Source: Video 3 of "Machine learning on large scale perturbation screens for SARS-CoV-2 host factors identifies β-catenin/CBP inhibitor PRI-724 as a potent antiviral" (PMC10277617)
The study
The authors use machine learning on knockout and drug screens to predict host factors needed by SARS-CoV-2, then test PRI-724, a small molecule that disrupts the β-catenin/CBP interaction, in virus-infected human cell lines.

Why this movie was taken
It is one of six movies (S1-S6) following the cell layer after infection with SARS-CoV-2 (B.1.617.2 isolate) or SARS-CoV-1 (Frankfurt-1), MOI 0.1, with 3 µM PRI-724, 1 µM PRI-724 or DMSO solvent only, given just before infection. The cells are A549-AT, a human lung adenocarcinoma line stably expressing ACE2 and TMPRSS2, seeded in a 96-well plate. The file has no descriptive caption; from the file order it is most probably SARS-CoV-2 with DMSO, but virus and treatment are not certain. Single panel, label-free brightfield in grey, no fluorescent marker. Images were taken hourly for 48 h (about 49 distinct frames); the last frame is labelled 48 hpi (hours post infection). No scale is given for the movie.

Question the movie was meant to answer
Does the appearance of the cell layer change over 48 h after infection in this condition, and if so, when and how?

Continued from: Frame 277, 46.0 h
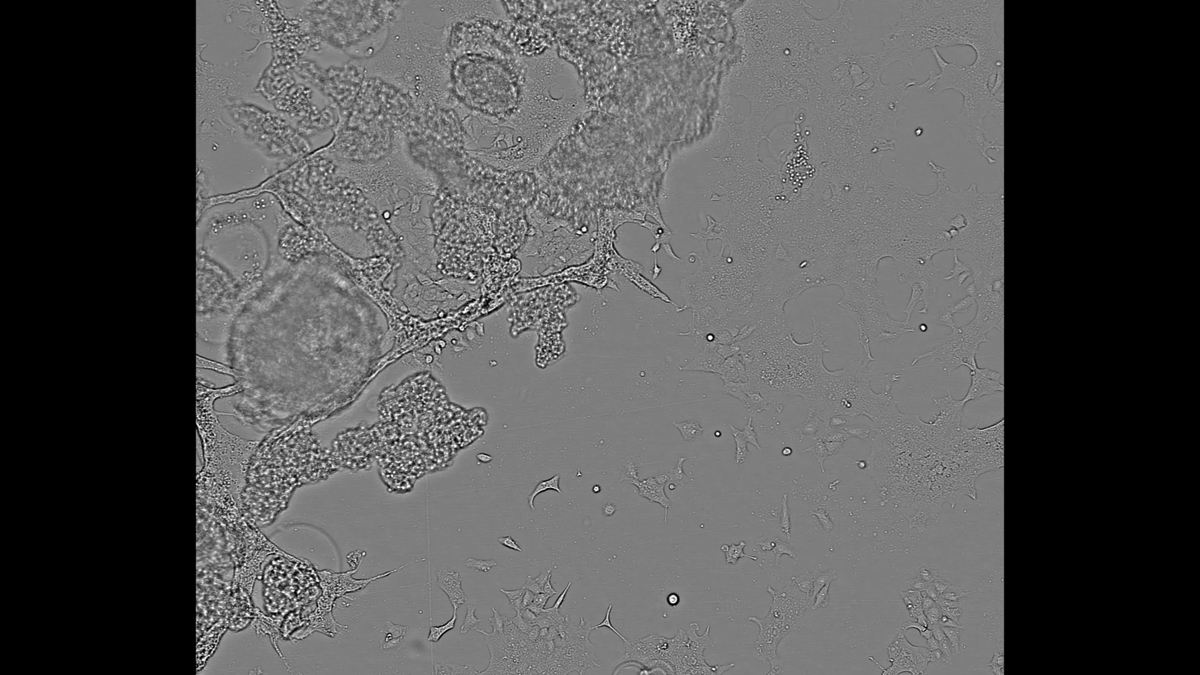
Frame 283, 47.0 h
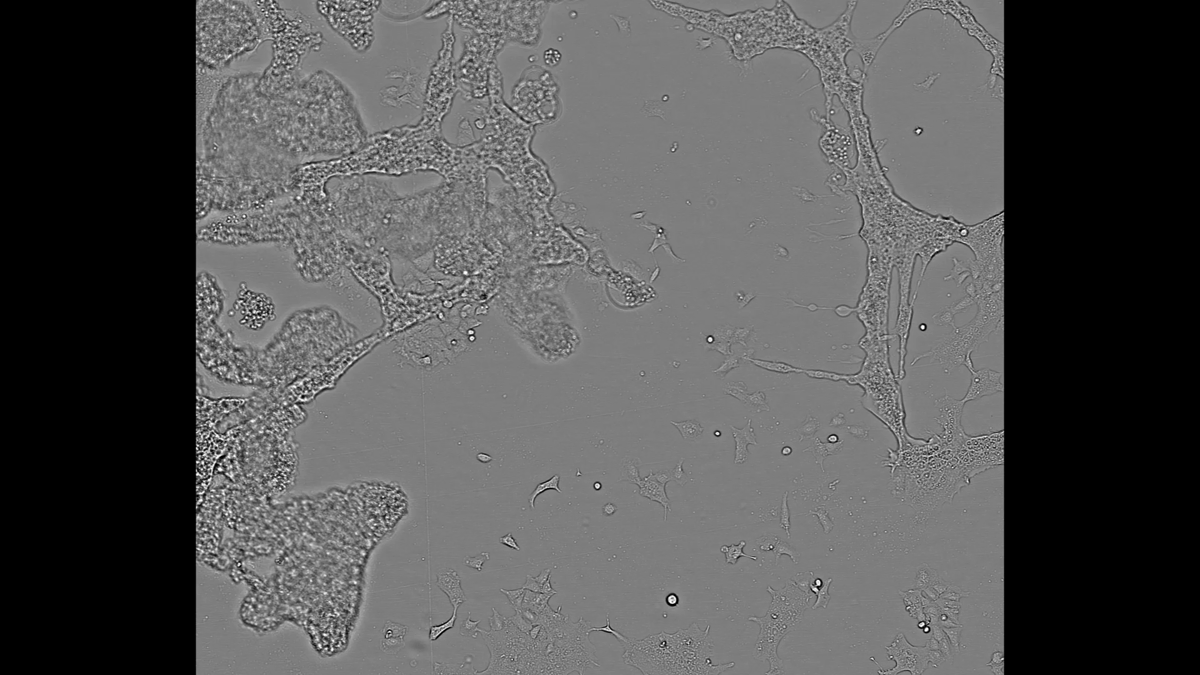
The flat syncytium on the side opposite the previous collapse has now given way too, confirming that this spread, granular area was fused tissue still under tension. It covers ground that held polygonal islands at 35 h, so cells that fused late meet the same end as those of the first wave. Within the hour it has pulled into a long, branched cord with smooth, concave edges, and bare plastic between the masses jumps from about a fifth to two fifths of the field. Slit-like openings and thin, beaded side strands suggest that shared cortical contraction is pulling against a few remaining anchors. Its lower end still merges with a flat, granular patch, so part of this territory holds for now.

The earlier cord has lost reach on one side, probably as anchors there failed, while the huge blurred ball and broad masses beside it have moved or refolded, as drifting rafts do.

The retreating tissue leaves scattered, spread cells behind. The arched cell holds, the small oval cell draws in to an angular shape, and a three-armed cell shortens one process. New round, refractile cells in the lower islands may be dividing or dying. Two small syncytial areas there remain flat, so collapse is still incomplete near 48 hpi.

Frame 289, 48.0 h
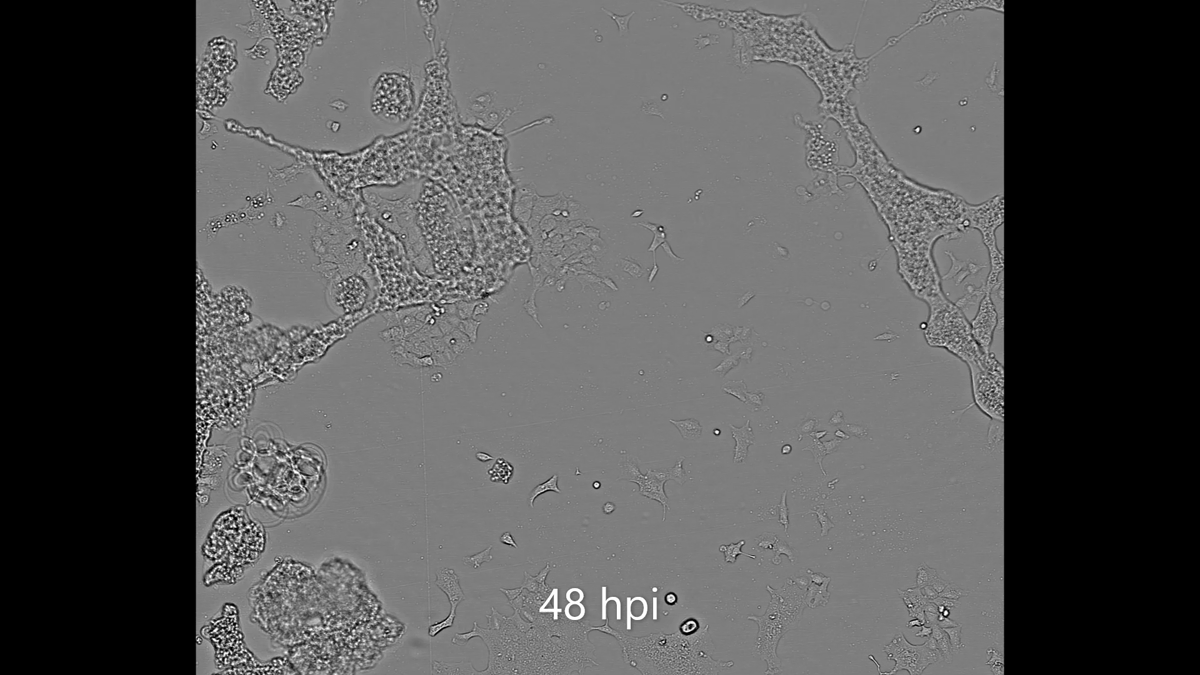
Contraction of the still-anchored syncytia goes on at 48 hpi. The flat patch that held the lower end of the newest cord has now collapsed, so the cord has shortened, lost its long side arm and swung toward the field's edge, leaving bare plastic. The central mass also draws in its arms and thickens around an open window, probably as shared cortical tension outlasts the adhesions. Its retreat uncovers spread, polygonal cells on both sides, so part of the central island was hidden rather than destroyed.

The huge blurred ball has gone, while a mass wrapped in thin clear blisters and a small cluster of spheres appear elsewhere. These are probably drifting syncytial debris with failing membranes. A new refractile oval with two inner parts resembles a dividing cell but may have drifted in.

The arched cell and two small flat syncytia still hold. Over 48 h, then, the sheet was lost by fusion from about 12 h and collapse and detachment from about 19 h; many islands spared at first fused later and collapsed too, leaving only small islands and scattered unfused cells. The movie alone cannot identify the virus or treatment.

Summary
A549-AT cells carry ACE2 and TMPRSS2, so spike on an infected cell can probably bind and fuse its neighbours. Through about 9 h the sheet stayed flat, joined and apparently dividing, with infection still silent in brightfield. From about 11–13 h, cell borders faded into flat, granular syncytia, which joined into a network by 21 h and left islands of polygonal cells. The first small syncytium contracted at 19 h; from 23–24 h large ones recoiled into thick, concave-edged cords and exposed bare plastic, probably because contraction of a shared actomyosin cortex overcame weakening adhesion. Most of the network collapsed by 28 h, broke apart at 30–32 h and left by 34 h as drifting rafts, some of which formed clear blisters. A second wave followed: flat tissue in the lower sheet collapsed soon after 34 h, while many spared islands lost their borders and fused between about 35 and 46 h, then collapsed at 46–48 h. At 48 h, about half the field was bare, with small islands, scattered spread cells and two flat syncytia still attached.

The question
Yes, the cell layer changes profoundly. The movie answers when and how clearly for this well: no definite cytopathic effect through 9 h, visible fusion by 12–13 h, a first small collapse at 19 h, large collapse from 24 h, network collapse at 26–28 h, break-up and loss at 30–34 h, then renewed fusion and collapse to 48 h. This indicates productive infection without effective protection. In the companion movies, the first and fourth wells keep an unbroken sheet for 48 h, the second and fifth lose roughly a tenth of it late, and the sixth is mostly bare by about 41 h. Within each group of three, loss grows in file order, as expected for 3 µM, 1 µM and solvent, so this third movie fits the solvent well of the first virus. That order is inferred, not labelled; one well per condition cannot measure viral yield, and replicates and an uninfected control are still needed.

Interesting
1. Some cells outlast fused neighbours, even beneath drifting rafts, yet many islands that escaped the first wave fuse 10–20 h later. Early escape may mean late infection; lasting survival may mean low ACE2 or TMPRSS2, an antiviral state, or infection without fusion. In other work, susceptibility to SARS-CoV-2 varies widely between cells of one culture (PMC8776252). The two outcomes are clear; the cause is unknown. Staining islands for nucleocapsid and both entry proteins at 34 h, and re-challenging cells still isolated at 48 h, would separate these.

2. Syncytia recoil within an hour, and separate territories fail at different times, from 19 to 48 h. Shared contractility may turn local adhesion loss into failure of the whole unit. I am confident of the recoil, moderately of the mechanism. Faster imaging with actin and paxillin reporters, traction-force measurement and myosin II inhibition after fusion would test it.

3. Dark granules gathered in several syncytia before collapse. They could be vacuoles, damaged organelles or condensing nuclei, and an early sign of death. In other work, spike-induced syncytia die by pyroptosis after membrane bubbling (PMC8384103). The association is moderately secure, causality uncertain. Time-lapse with nuclear, lysosomal, caspase and membrane-integrity dyes would show what they are and whether they predict collapse.

